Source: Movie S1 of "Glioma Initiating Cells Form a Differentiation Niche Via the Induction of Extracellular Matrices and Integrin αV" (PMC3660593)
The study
The authors established clones of glioma initiating cells (GICs) from tumours of human malignant glioma patients. The clones are kept as floating spheres in serum-free neural stem cell medium with growth factors. Adding 10% fetal calf serum (FCS) is used as the stimulus for differentiation, and the authors test what extracellular matrix proteins and integrins do in the process.

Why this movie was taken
It is the control in a set of movies of GIC spheres treated with integrin-blocking antibodies or integrin-binding peptides. Here spheres were pre-treated for 30 min with control IgG, then given serum in a non-coated dish. The other antibody movies use anti-integrin α2 or αV. Grey-scale transmitted-light time-lapse on an Olympus IX81 with a CO2 chamber; there is no fluorescent marker. Single panel, 75 frames. The printed clock (read as h:min:s) runs from 00:00:00 to 21:59:34, about 18 min per frame if evenly spaced. No scale bar is visible; which GIC clone is shown is not stated.

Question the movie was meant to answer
What do a GIC sphere and its cells do over about 22 h in serum when only control IgG is present?

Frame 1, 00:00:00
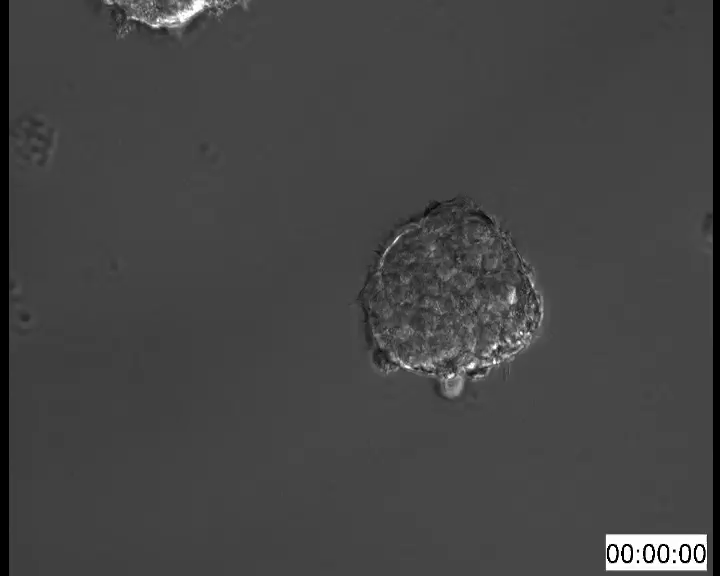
Glioma initiating cells are the stem-like cells of a malignant glioma. In serum-free medium with growth factors they divide without a substrate and hold to one another, probably largely through cadherins, as a floating sphere. Serum pushes them toward differentiation, and it also carries adhesive proteins such as fibronectin and vitronectin that can coat bare plastic. Integrins are the receptors that would grip such matrix, whether it comes from serum or from the cells themselves, and link it to actin and to adhesion signalling. This movie sets the baseline: control IgG should leave the integrins free, so whatever the sphere does here is the response that α2 or αV blockade can be compared against.

At the start the cells still favour each other over the dish. They are packed into a compact, rounded cluster whose individual outlines show as a cobblestone texture, and no cell has crawled onto the surrounding plastic. The edge is not inert, though: short spiky or ruffled protrusions fringe it, probably filopodia and small lamellipodia already probing, and one rounded cell or large bleb bulges from the margin. A second sphere, partly in view, has a similarly ragged edge. A single frame cannot tell whether the sphere has begun to attach or is merely resting on the bottom.

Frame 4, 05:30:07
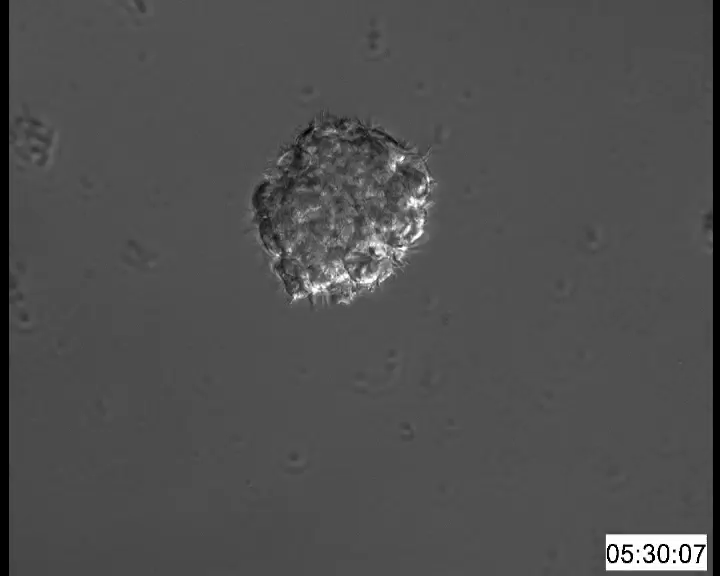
The sphere has not yet spread in serum. Its cells still hold together, and its footprint is about the same after five and a half hours, with no cell out on the plastic. It is not firmly anchored either: it has moved about 0.7 of its own diameter, while the second sphere, which at first shifted the same way, has left view. Specks stuck to the plastic stay put, so the spheres themselves moved over the dish, and their shared early shift points to passive drift more than crawling. The sphere travelled less from about 04:00 onward, perhaps because its first weak contacts are forming.

The surface cells are the ones responding. They now carry more and longer fine spikes, probably actin-filled filopodia, and swell into separate lobes, so the smooth, tightly bounded rim has become bumpy. Serum lysophospholipids and growth factors commonly drive such Rho-family remodelling. With integrins unblocked, these protrusions could sample adsorbed fibronectin or vitronectin, but no stable, force-bearing adhesion is evident yet.

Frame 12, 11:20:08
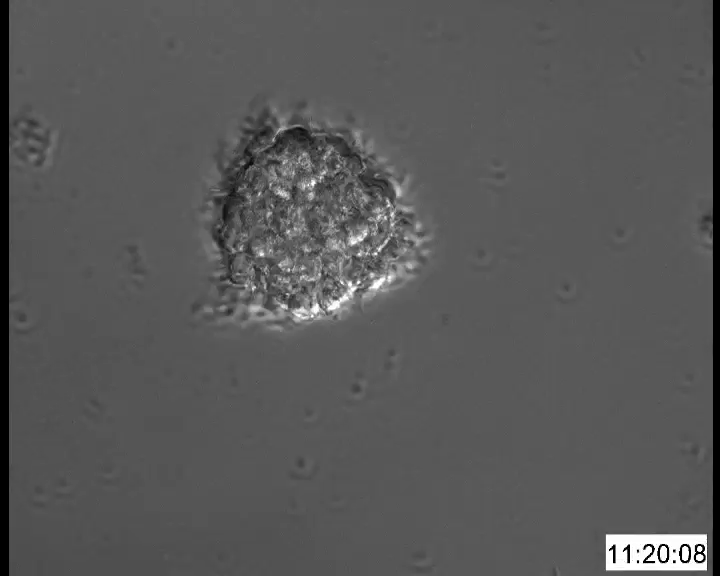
The sphere has gone from probing to gripping the dish. At 07:10 its cells still bore only spikes and rounded blebs, and the sphere had drifted by nearly another fifth of its diameter, so any contacts suggested by its slowing after 04:00 were not yet firm. By 08:50 it had almost stopped and a thin, flat fringe lay along its lower-left base, so the first lasting contacts probably formed between these times. By 10:30 a skirt of protrusions and probably cell fronts surrounded its base, blurred because it likely lies on the plastic, below the focal plane. Over the next 50 minutes the skirt widened unevenly, reaching farthest at two lower corners.

Basal cells are probably binding adsorbed vitronectin or fibronectin, or matrix they have secreted themselves, through unblocked integrins. Linking these to actin lets protrusions persist and pull, which may explain the body's more angular outline. The hours of delay could reflect matrix deposition or changes in adhesion machinery. Cell–cell cohesion still dominates: the main mass is about as wide as before, and no cell has clearly detached.

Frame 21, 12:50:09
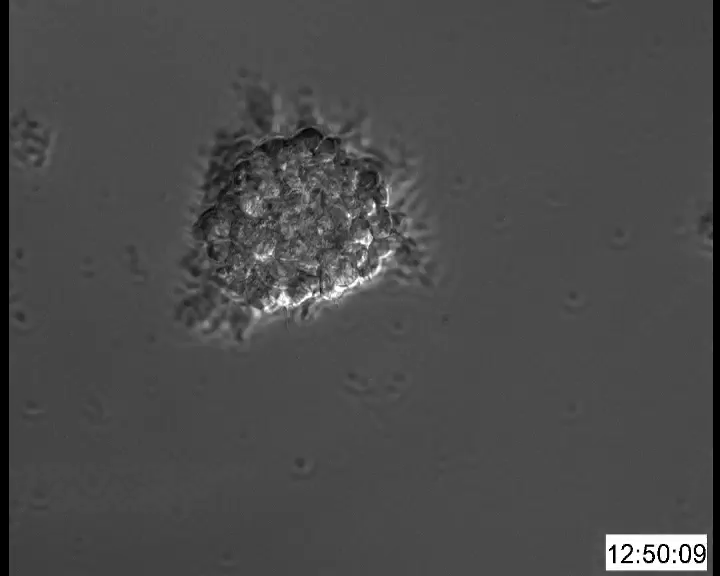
The sphere has moved from gripping the dish to starting to spread over it. Basal cells are extending outward at separate sites rather than as an even ring. At the upper left, a broad, flat front, probably one or a few cells, emerges from the skirt by 12:10, is distinct by 12:20 and persists to 12:50. The lower-left corner also pushes outward, and the right flank carries radial, finger-like processes. Such persistence suggests that actin-driven protrusions are now being stabilised by integrin adhesions, although no adhesions can be seen directly. Not every attempt lasts: at the upper right a squarish lobe pushes out from about 11:40, is largest at 12:30 and has drawn back by 12:50, perhaps because it never gained a firm hold.

Between the two lower corners, the margin has stayed nearly bare and become straighter, as expected if anchored cells pull on a cohesive edge between them, probably through actomyosin. The main mass has widened only slightly, so spreading is still mostly at the base. Many surface cells remain rounded and lobed, perhaps because they lack contact with the substrate, and no cell has clearly broken away.

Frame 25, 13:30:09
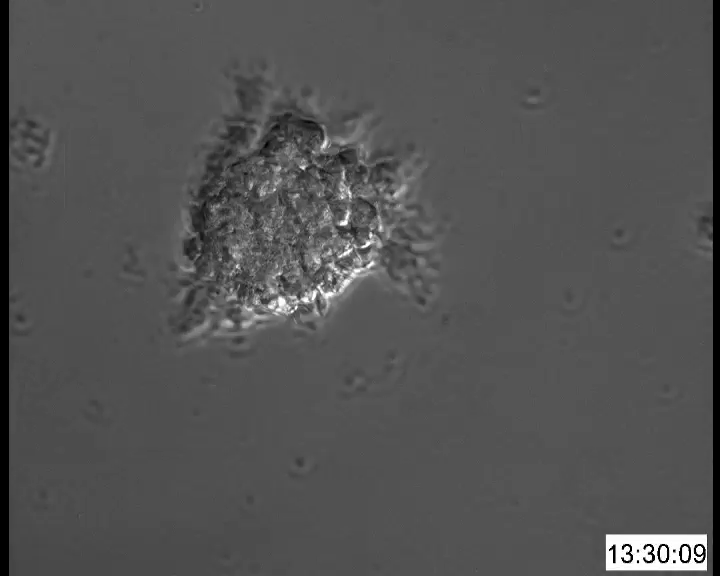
The sphere is now recruiting cells from its flank into the spreading base. At the upper right, where a lobe had just drawn back, a broad lobe, probably one or a few cells, pushes out again by 13:00 and stands clear of the compact mass through 13:20. By 13:30 its sharp outline has given way to a rougher, blurred patch continuous with the basal skirt, so these cells have probably settled toward the plastic, though partial retraction is possible. Below it, the separate fingers on the right flank have filled in to a broader apron reaching farther at the lower right corner, as if neighbouring fronts are consolidating on integrin adhesions.

The mass is also deforming: its top has drawn into a blunt peak, and the bare lower margin has become concave toward the lower right corner. That suits traction from anchored fronts against a still cohesive body. Its surface cells look less distinctly rounded, perhaps from flattening or tighter packing, although focus could contribute. No cell has clearly detached.

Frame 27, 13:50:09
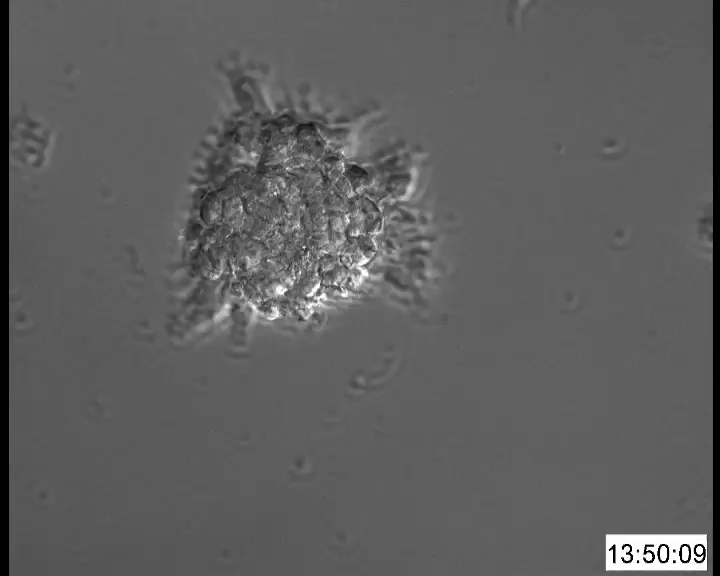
The sphere now behaves as two layers: a basal skirt that holds its ground and a loose upper body that keeps reshaping. The outer fronts hold or slightly extend their reach over these 20 minutes, as expected if integrin adhesions anchor them. The upper-right patch persists and becomes a fan with a distinct outer rim, which favours settling over the retraction left open earlier. The upper-left front looks narrower and more stalk-like as it goes on creeping outward, and a separate blunt process now projects beside the lower-left corner.

Above them, the blunt peak has broadened into a rounded top, the lower margin bulges again, and surface cells regain rounded outlines. The peak and concavity were therefore transient, not evidence of steadily building traction, and the apparent flattening did not last; focus may have contributed. Cells are probably shifting and rebalancing cortical tension while their junctions hold. Straight strands toward the lower-right corner at 13:40 suggest processes under tension, but no cell has clearly left.

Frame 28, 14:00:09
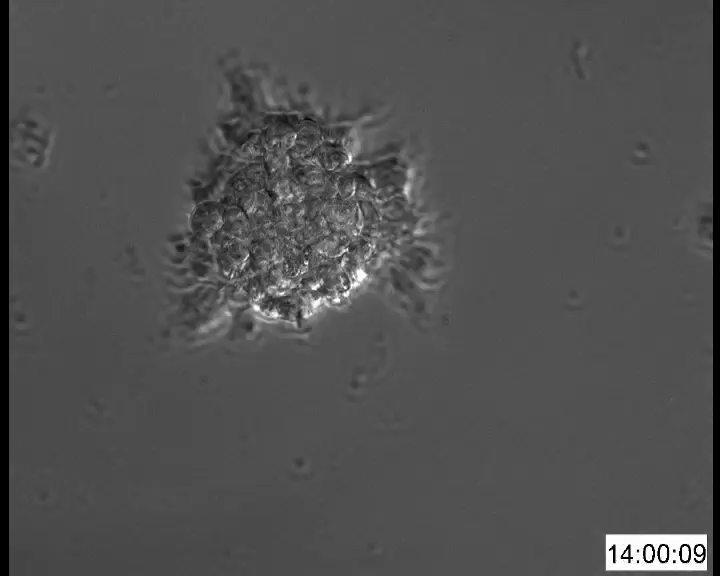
The anchored base holds its reach while the cells above it keep rearranging, and the boundary between the two layers is softening. Over these ten minutes the upper-left front and upper-right fan stay put, in line with adhesions that outlast individual protrusions. On the right, the body's formerly crisp rim now grades into the fan and apron, so flank cells may be lowering onto the skirt and feeding it. Part of this could be a small focus shift, since cells in both layers look more sharply resolved.

Smaller processes turn over faster. The left flank now shows several separate short processes, while the blunt one beside the lower-left corner has shortened, probably because its adhesion failed to mature. The upper-left front has a broad base again, so its stalk-like narrowing was temporary. Rounded cells bulge individually from the body, suggesting cortical tension and perhaps looser junctions, yet none has clearly detached.

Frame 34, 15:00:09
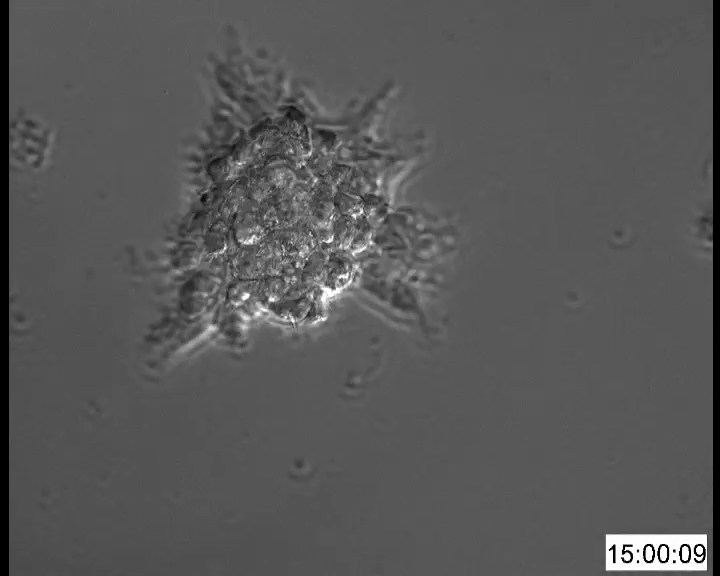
The sphere has resumed outward spreading, and its base is becoming a star of a few long fronts rather than an even ring. The lower-left front lengthens from about 14:20 into a tapered, straight-edged extension. The upper-left front advances at a steady pace through the hour, by a little over a tenth of the original sphere's diameter, broadens, and by 15:00 probably holds several cells. A slender process emerges at the upper right by about 14:50 and is distinct at 15:00. Cells are probably polarising where integrin adhesions have matured, with Rac-driven protrusion ahead and contraction behind. Taut strands toward the lower-right corner and curved margins between fronts fit tension shared through cell–cell contacts.

The upper-right fan was less stable than I suggested: rounded cells bulged over it by 14:20, and narrow processes replaced its broad rim by 14:40. On the right apron and near the lower-left corner, rounded outlines now lie beyond the compact body, so some cells may be moving down into the base. The body's top has tapered, yet most of the mass still coheres and no cell has clearly detached.

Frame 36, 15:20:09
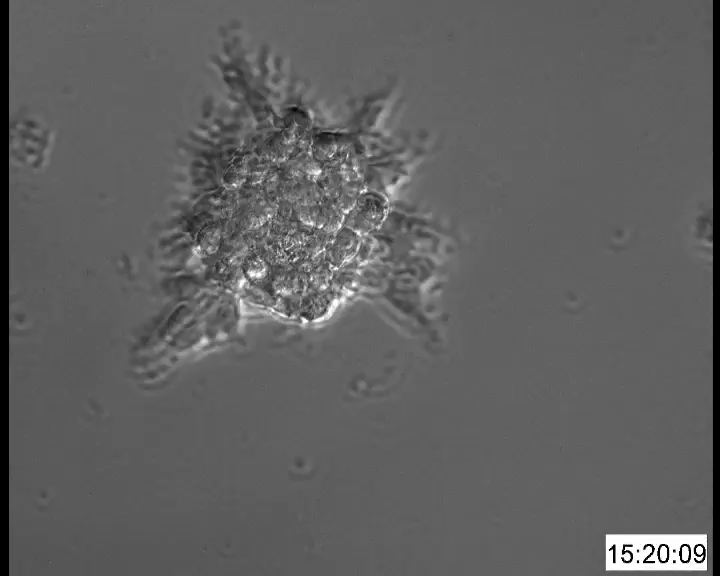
The basal cells are turning the lower-left front from a single tapered extension into what looks like a small multicellular stream. It forks and widens by 15:10, then advances further by 15:20 with a blunt end and several elongated, parallel outlines. The rounded outline that lay beside it at 15:00 is no longer distinct, which supports cells descending from the body and elongating as they gain substrate, though individual cells cannot be followed with certainty. Neighbours probably follow the leading cells because cell–cell junctions persist while integrin adhesions give traction.

Elsewhere the cells consolidate more than they advance. The upper-left front keeps its reach but resolves into a dark strand running back to the body, with fine processes beside it, and the slender upper-right process persists. Between the two lower fronts, the body's lobed edge becomes a smooth, continuous arc, perhaps under shared cortical tension. Upper cells remain labile: one on the right flank swells outward into a rounded bulge. None has clearly detached.

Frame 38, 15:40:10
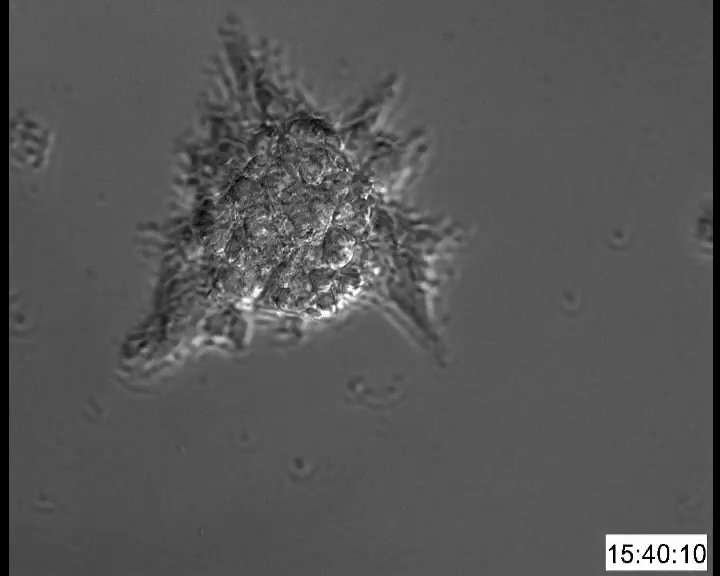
The basal cells are now pulling into tapered, spindle-like shapes, and the star's arms are joining along the flank. At the lower left, the front creeps a little farther out, and the notch that separated it from the left flank fills, leaving one nearly straight, cell-filled edge by 15:40. Neighbouring cells have probably spread into that corner while keeping their junctions, with tension between anchored fronts straightening the margin. At the lower right, the patchy apron resolves into a dark, elongated wedge pointing at the corner, while the upper-left front gains slender, aligned outlines as it creeps toward the edge of view. Polarised actomyosin pulling against integrin adhesions could produce both.

The compact body looks slightly narrower, perhaps because flank cells are moving into the base, though compaction is also possible. The right-flank bulge no longer projects by 15:40; where its cell went is unclear. The smooth lower arc I linked to cortical tension is lobed again, so it was transient. No cell has clearly detached.

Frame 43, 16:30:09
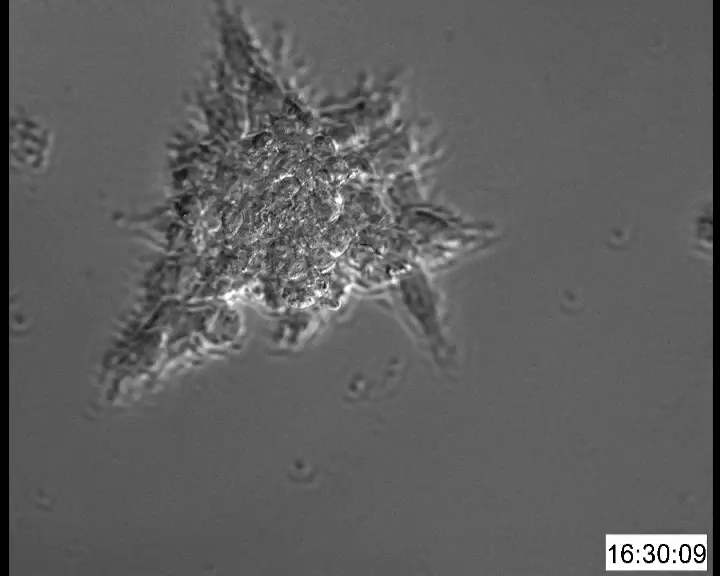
The sphere is starting to collapse into a mound as its cells feed the spreading base. On the right flank, rounded cells appear beside the compact body from 16:00. By 16:20 they fill much of the gap to the apron, and the body's once crisp outline is now broken and narrower. This favours the flank-cell recruitment I left open at 15:40 over simple compaction. As cells exchange neighbour contacts for integrin-based grip, substrate adhesion is probably beginning to outcompete cohesion.

The base lengthens at the same time. The lower-left stream advances steadily, and the upper-left front reaches farther, its tip passing out of view from about 16:00. The right apron sharpens from about 16:10 into a new pointed arm, and a slender process lengthens from the left flank. The lower-right wedge, by contrast, keeps its reach as a slim spindle, perhaps one elongated cell. At the upper right, separate processes give way to a broader, many-tipped patch by 16:30. Short processes also thicken beneath the formerly bare lower margin. Even so, every arm remains joined to the mass as far as it can be followed.

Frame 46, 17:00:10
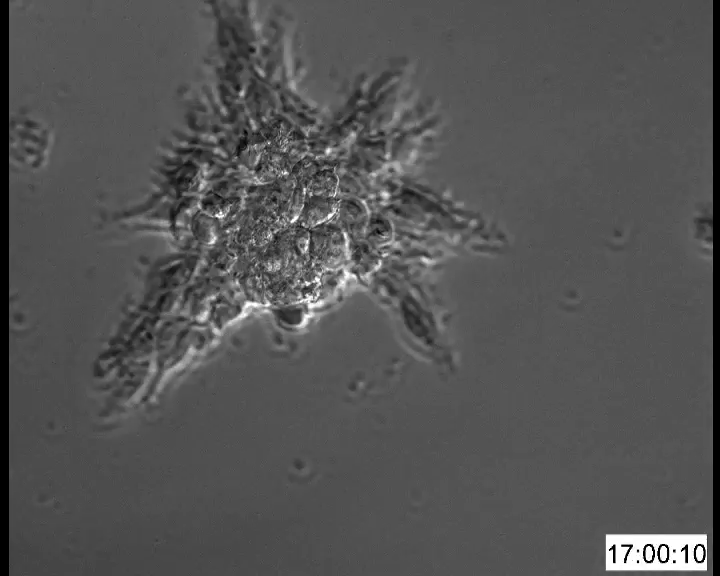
The basal cells are lining up along the axes of the star's arms, so the base is growing more by elongation and alignment than by new reach. In the lower-left stream, the outlines become long and parallel by 16:50. The rounded outline near its root is no longer distinct, and the inner margin pulls into a nearly straight edge, as expected if cells sharing junctions polarise together under actomyosin tension. The many-tipped upper-right patch resolves into separate spindle-like processes, and the right arm fills and creeps outward. The lower-right spindle keeps its reach.

The processes that thickened beneath the lower margin have not grown into an arm. One dark, rounded projection dominates there by 17:00, but a faint, blurred foot still reaches beyond it, so some anchorage probably persists on the plastic below the focal plane.

The compact body narrows further, and large rounded cells stand out individually on it and along both flanks by 17:00. This suggests loosening cohesion, although cortical swelling or rounding before division is possible. No division or clear detachment is visible.

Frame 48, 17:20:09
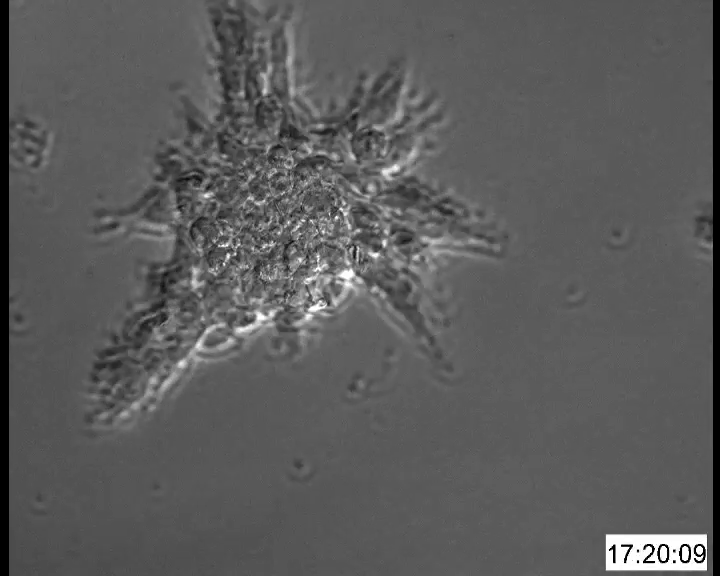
The surface of the upper body keeps reshaping while its arms hold. At 17:00 large rounded cells stood proud of it; by 17:20 many of those outlines have given way to a finer cobblestone whose border is hard to trace toward the left and upper arms. A few cells may be flattening or intercalating there, but the mass still stands above the base and its lower and right edges remain distinct, so one such view does not show that it has merged. The large bulges at 17:00 were mostly short-lived, fitting labile cortical tension better than steady loosening.

A rounded cell stands out within the upper-right patch by 17:10 and stays there, and another is distinct at the upper-left arm's root by 17:20. They could be cells moving down onto the base or spread cells rounding before mitosis; no division is visible.

The arms hold most of their reach. The lower-left stream creeps outward, its inner edge drawn taut, while the left flank's short process gains a broader base. The dark projection below the body fades, but the blurred foot beneath it stays, so that edge probably still holds the plastic at a point or two. No cell has clearly detached.

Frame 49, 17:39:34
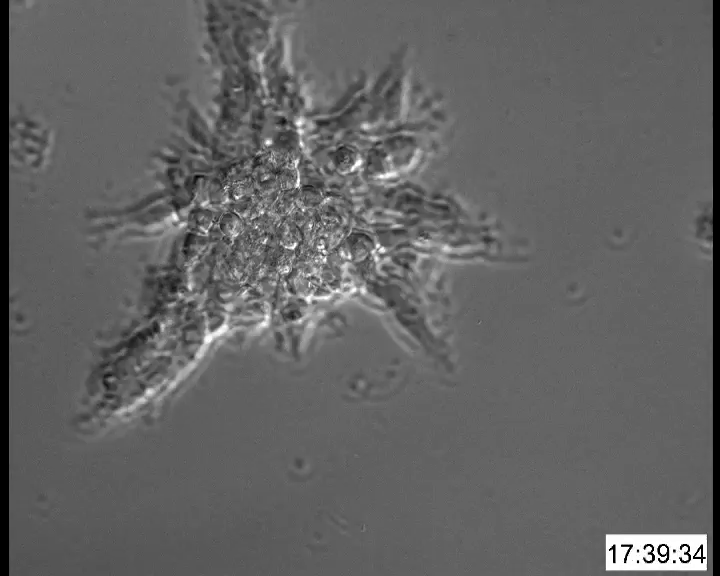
The spread base keeps gaining cells and processes while the upper body shrinks to a smaller cluster. That cluster has a distinct edge all round, with individually rounded cells on it. Its narrower top, beside a broader, better-filled root of the upper-left arm, fits cells descending into the base, although compaction could add to this.

The right arm sends out a slender process well beyond its former tip, probably an actin-driven leading extension, and several spindle-like processes spread along the upper-left flank. The lower-left stream only creeps. Several short processes now stand beneath the lower margin where a single blurred foot had remained, so that edge is adding new holds.

In the upper-right patch, two rounded outlines now lie near where one stood out. Division is possible, but so is a second cell arriving or rounding up. The outer rounded cell at the upper-left root is no longer distinct, and no cell has clearly detached.

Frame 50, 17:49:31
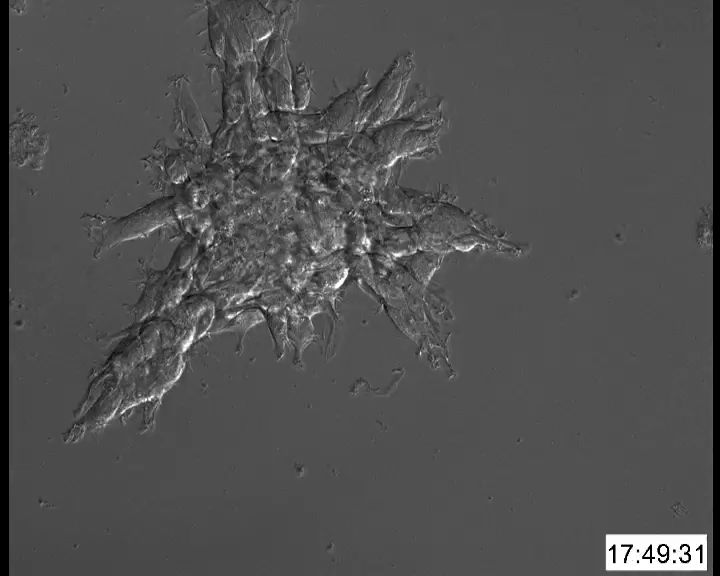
The basal cells now show how they hold the dish, because focus has dropped to the plastic; the upper cluster's apparent disappearance is therefore optical, not sudden flattening. The arms keep nearly the same reach, so little moved in these ten minutes, but the blurred skirt proves to be elongated cells packed side by side, confirming that it lay on the substrate. The left-flank process looks like one tapered cell ending in a forked, ruffled tip, and fine spikes fringe most arms, probably filopodia and small lamellipodia still sampling the surface.

Along the lower margin, several tapered feet are joined by concave edges, as expected if discrete integrin adhesions resist actomyosin tension. The lower-right arm is a broad sheet, probably of several cells, not the single slim spindle I suggested. The two rounded upper-right cells are no longer distinct and may lie above this layer, leaving division unresolved.

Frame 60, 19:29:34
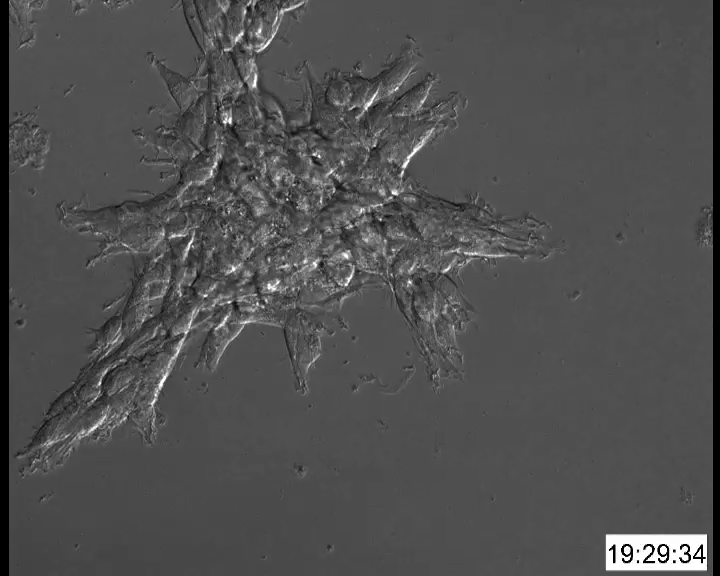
The sphere is turning into a flat, star-shaped colony, fed by cells moving out along its arms. With the arms in focus throughout, elongated outlines now resolve across the former blurred centre, suggesting that it has thinned, although cells above this plane could be missed. Basal cells advance farthest in the lower-left stream, by about a quarter of the original sphere's diameter, and its flank fills with parallel, spindle-like cells. The right arm thickens and lengthens almost as much. The left-flank process stays a single tapered cell until about 18:20, then broadens into a multi-tipped arm by 19:00, probably as neighbours follow it. The lower-right arm catches a loose strand of debris by 18:40 and bends it toward itself, a sign that its protrusions pull.

Cohesion still limits escape. One spindle cell beside the upper-left arm becomes a teardrop nearly clear of the mass from 18:20 to 19:00, then regains a broader connection. The arm itself narrows to a strand-like waist around 19:00, as expected if outward-pulling cells strain junctions behind them. Along the lower margin, several feet resolve into two main ones, probably as stronger integrin adhesions outlast weaker ones. No cell has clearly detached.

The colony is also gaining neighbours. Ruffled processes of other spread cells advance into view at the far upper left; they may come from the second sphere, but their source is hidden.

